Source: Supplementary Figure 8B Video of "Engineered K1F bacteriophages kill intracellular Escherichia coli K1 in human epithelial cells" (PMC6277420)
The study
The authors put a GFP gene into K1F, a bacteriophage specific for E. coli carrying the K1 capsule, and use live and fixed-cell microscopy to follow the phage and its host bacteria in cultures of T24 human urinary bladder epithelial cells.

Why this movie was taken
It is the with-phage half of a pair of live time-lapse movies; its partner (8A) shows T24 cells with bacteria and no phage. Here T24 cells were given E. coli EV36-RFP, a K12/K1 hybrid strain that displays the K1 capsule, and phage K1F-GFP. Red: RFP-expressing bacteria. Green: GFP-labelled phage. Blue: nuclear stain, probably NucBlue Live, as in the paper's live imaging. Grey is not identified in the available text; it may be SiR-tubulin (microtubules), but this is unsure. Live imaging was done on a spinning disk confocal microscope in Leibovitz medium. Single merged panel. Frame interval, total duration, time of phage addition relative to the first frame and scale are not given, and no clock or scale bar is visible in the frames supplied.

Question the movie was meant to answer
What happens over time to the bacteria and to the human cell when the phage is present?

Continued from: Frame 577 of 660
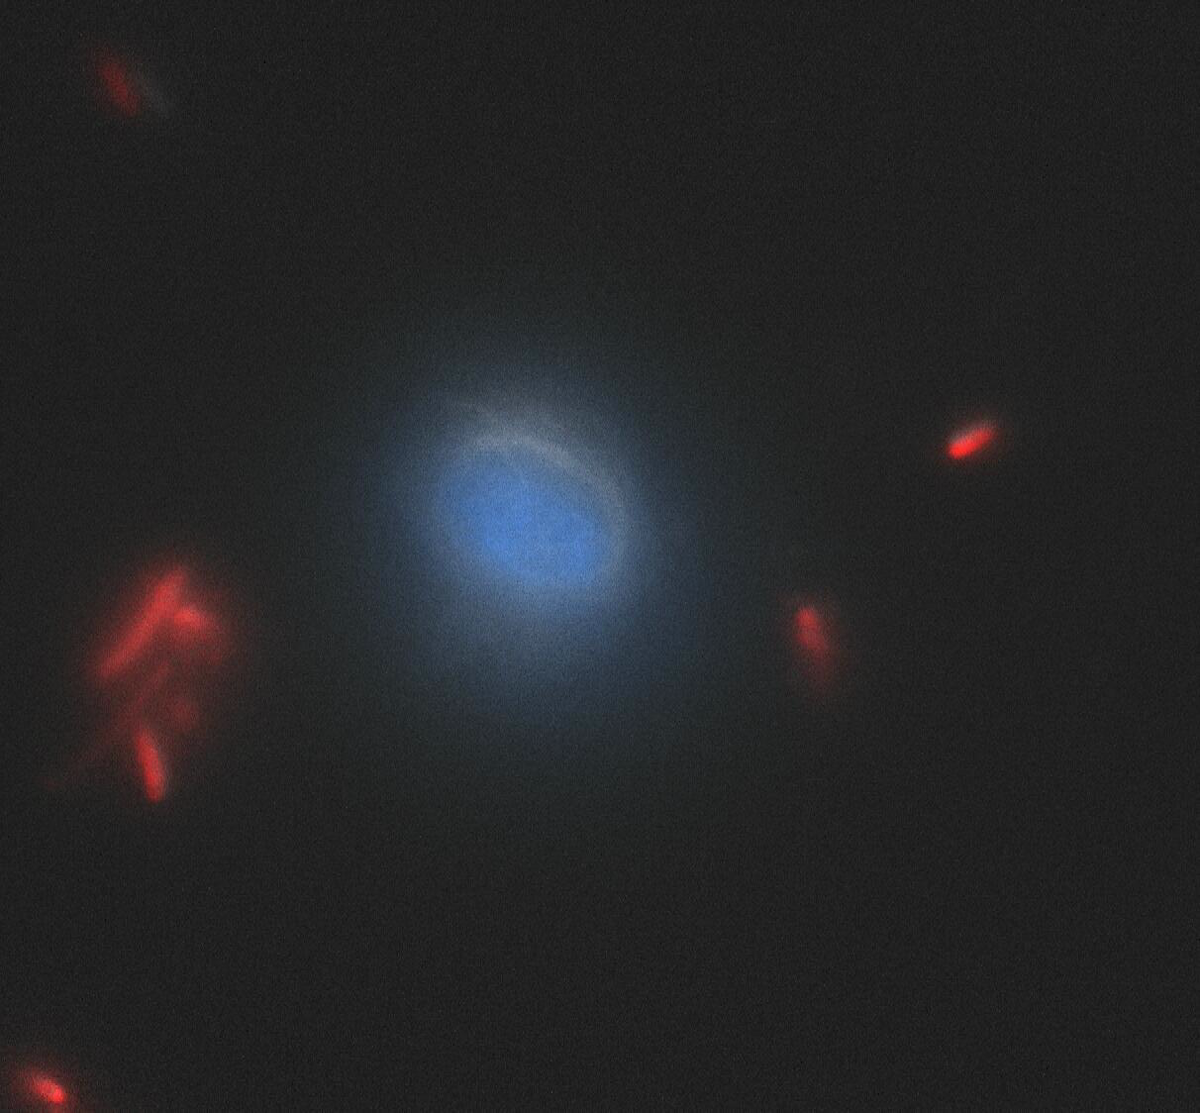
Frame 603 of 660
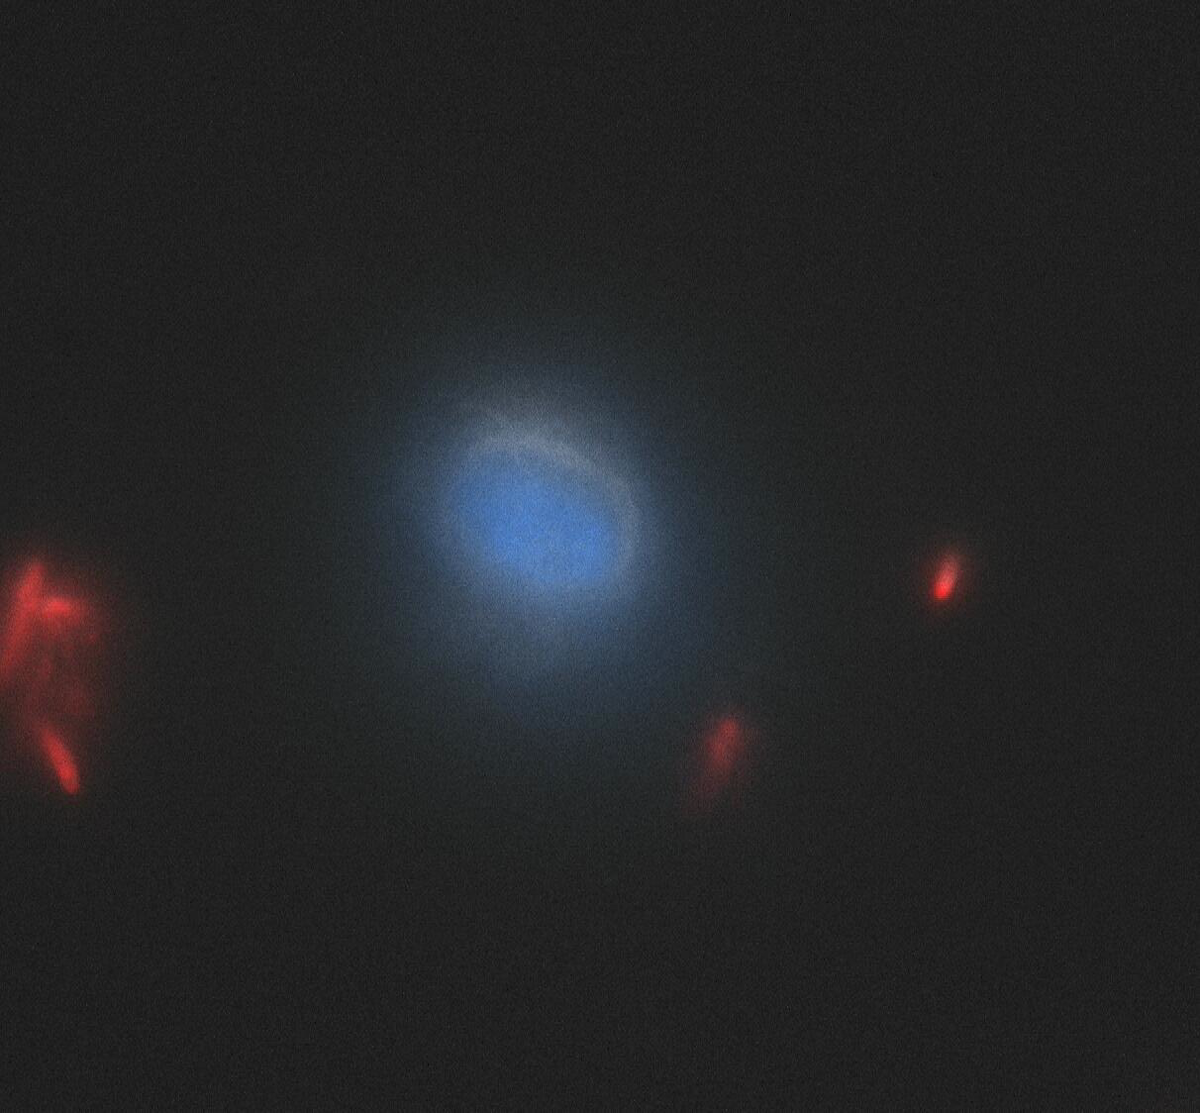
EV36's captured long rod stays locked into the largest linked group, strengthening adhesion over chance overlap. The long rod, end rod and short arm rock together to a steeper angle, back, and steeper again, while the junction between long rod and end rod holds. The whole group dims once and recovers, again a focus change rather than RFP loss, as it moves farther from the T24 cell and begins to leave view.

Fewer bacteria remain around the T24 cell, but this is not evidence of phage clearance. One edge rod blurs as it moves out; another, already dim, disappears with its fate unseen. The rod beyond the T24 cell nearly fades, then refocuses, still RFP-filled. The blurred body now passing along the T24 cell's flank, brighter at one end, is the same V-shaped group that arrived early in the movie: it has drifted slowly around the cell without breaking up, losing its RFP or visibly settling. No clear K1F-GFP appears.

The T24 nucleus stays smooth. Its brief sideways jump is shared by the bacteria, favouring stage movement over cell motility, but their continued travel past it is their own drift or flow.

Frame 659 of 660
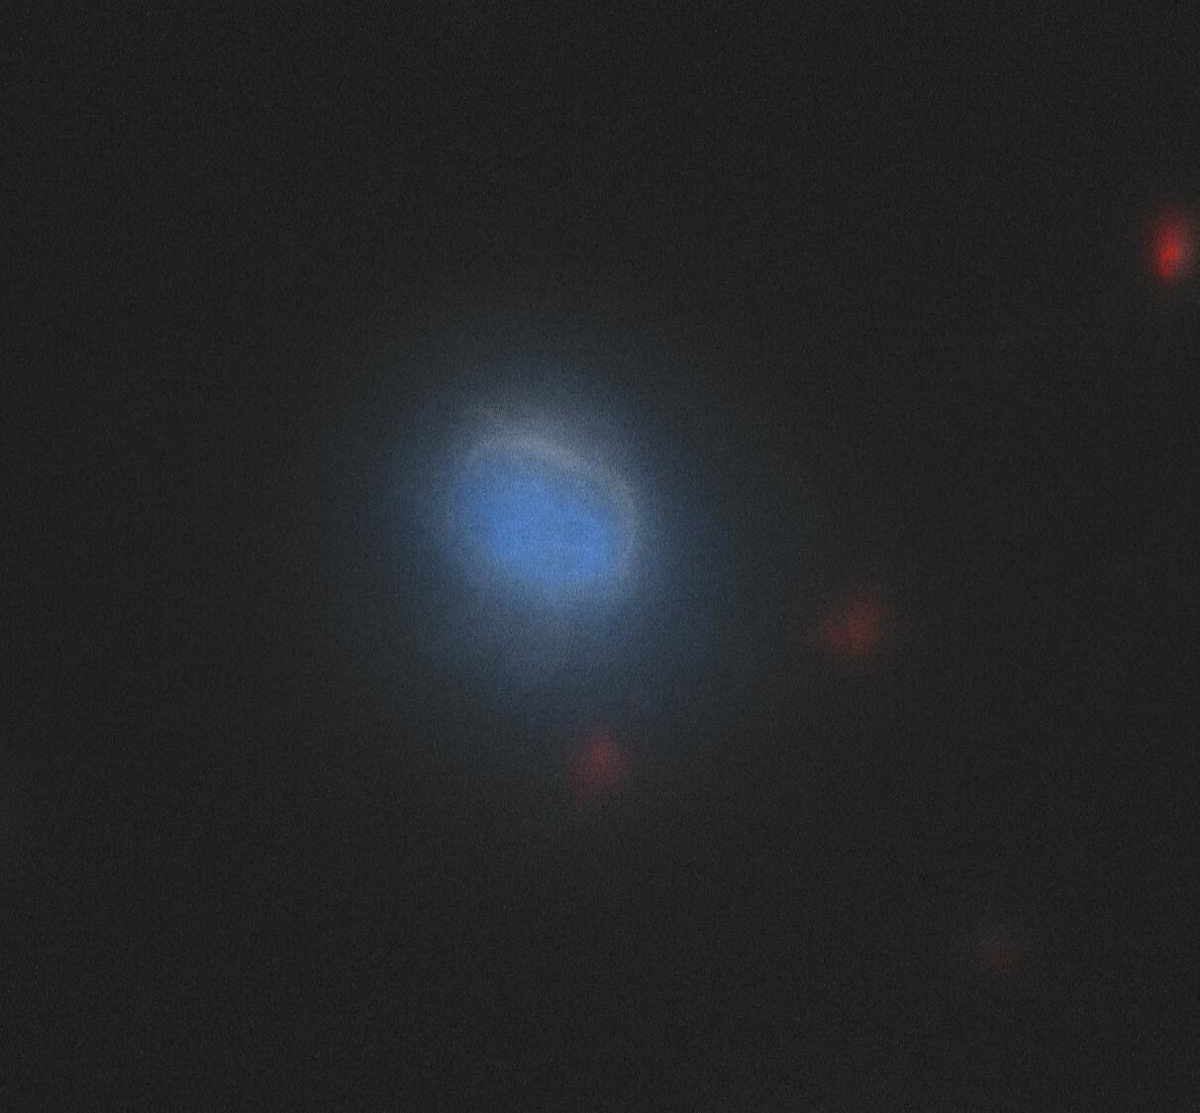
EV36's largest linked group leaves the field still joined, so most of the drop in bacteria around the T24 cell reflects drift, with no phage clearance shown. Its short arm and the blurred cells behind it rock together before crossing the edge, and new RFP-filled bacteria enter from other edges.

One bacterium comes closer to looking damaged than any other. The sharp rod beyond the T24 cell blurs, and small RFP-filled granules then appear beside it and move with it. The rod brightens only partly on two occasions and otherwise stays dim, even when a granule looks sharp, and the pair almost vanishes before partly returning. A lysing cell with RFP-bearing fragments could look like this. So could a tilted rod carrying a small, dim neighbour, and RFP that returns argues against a clean burst, so its fate is open. The V-shaped group on the T24 cell's flank creeps closer with little turning; it may be weakly tethered, but it is still moving and dims at the end.

The movie ends with no clear K1F-GFP and an intact T24 nucleus. Phage may have been too few, too dim or slowed by poorly growing hosts, so this field neither demonstrates nor rules out K1F protection.

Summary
K1F depends on the K1 capsule: in other work, its tailspike binds and cuts polysialic acid before the phage infects and bursts the bacterium. Here, that attack never becomes clearly visible. EV36 starts as two scattered RFP-filled rods (frame 1), then becomes more common around the T24 cell as single rods, long rods and linked groups by frame 319. Most of this gain is arrival; one long rod followed from about 301 to 505 shows no measurable growth. A V-shaped group that enters by about frame 50 is still RFP-filled beside the T24 cell at 659. The largest, T-shaped group also holds together; it apparently gains a small end cell at about 333, loses it at about 429, and is joined by the long rod at its end rod (527–603). A round bacterium about twice a rod's width appears repeatedly from 205 to 357 without bursting. Fewer bacteria remain by 659, after the T group drifts away. The T24 cell loses its tapered tip between 1 and 85, probably partly by retraction, but keeps a smooth nucleus of nearly constant size after that. No real times are available, only frame numbers.

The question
The movie answers partly what happens, but not what the phage causes. EV36 accumulates (1–319), persists as RFP-filled rods and groups (319–603), then thins out (603–659), largely through observed drift. I saw no clear lysis. The nearest to it is one rod that turns dim and granular from about 615, which focus could also explain. No K1F-GFP signal rises above background on or off the bacteria at any time, so infection cannot be confirmed or excluded. The T24 cell shows no blebbing or nuclear fragmentation. Its fibre label fades steadily to just over half its starting brightness, as bleaching would cause.

The no-phage partner (8A) looks very different: EV36 already covers about a quarter of the field at the start and about three quarters later, and T24 cells round up, bleb and shrink their nuclei. That contrast is in the direction of protection. However, this movie begins with two bacteria rather than hundreds, so starting density alone could explain it. Protection would need matched inocula, many fields, known phage dose and timing, and viable bacterial counts.

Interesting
1. EV36 forms linked groups and long rods. In other work K1F does block division in EV36, mislocalising FtsZ and giving long, multi-ringed filaments [PMC9372555]. Yet long filaments are also common in the no-phage partner, so phage is not needed to explain them. Confidence: high that long forms exist, low for a phage cause. Test: membrane and FtsZ labelling, with and without phage, from the same culture.

2. Groups gain and lose members by contact. The T's short arm lengthens by about a third when its end cell appears (about 333) and returns to its old length when that cell leaves (about 429); the long rod touches the arm and separates (421–425), but later turns with the group's end rod (527–603). Capsule trimming might expose sticky surfaces. Confidence: moderate for adhesion, low for mechanism. Test: polysialic acid staining, and active versus inactive endosialidase.

3. A round, RFP-filled bacterium keeps its shape and width in repeated sightings (205–357). Wall damage by phage enzymes could round a cell, but round RFP-filled bodies also occur in the no-phage partner. Confidence: high that it is round, moderate that all sightings are one cell, low for cause. Test: membrane, cell-wall and DNA dyes with three-dimensional time-lapse, with and without phage.

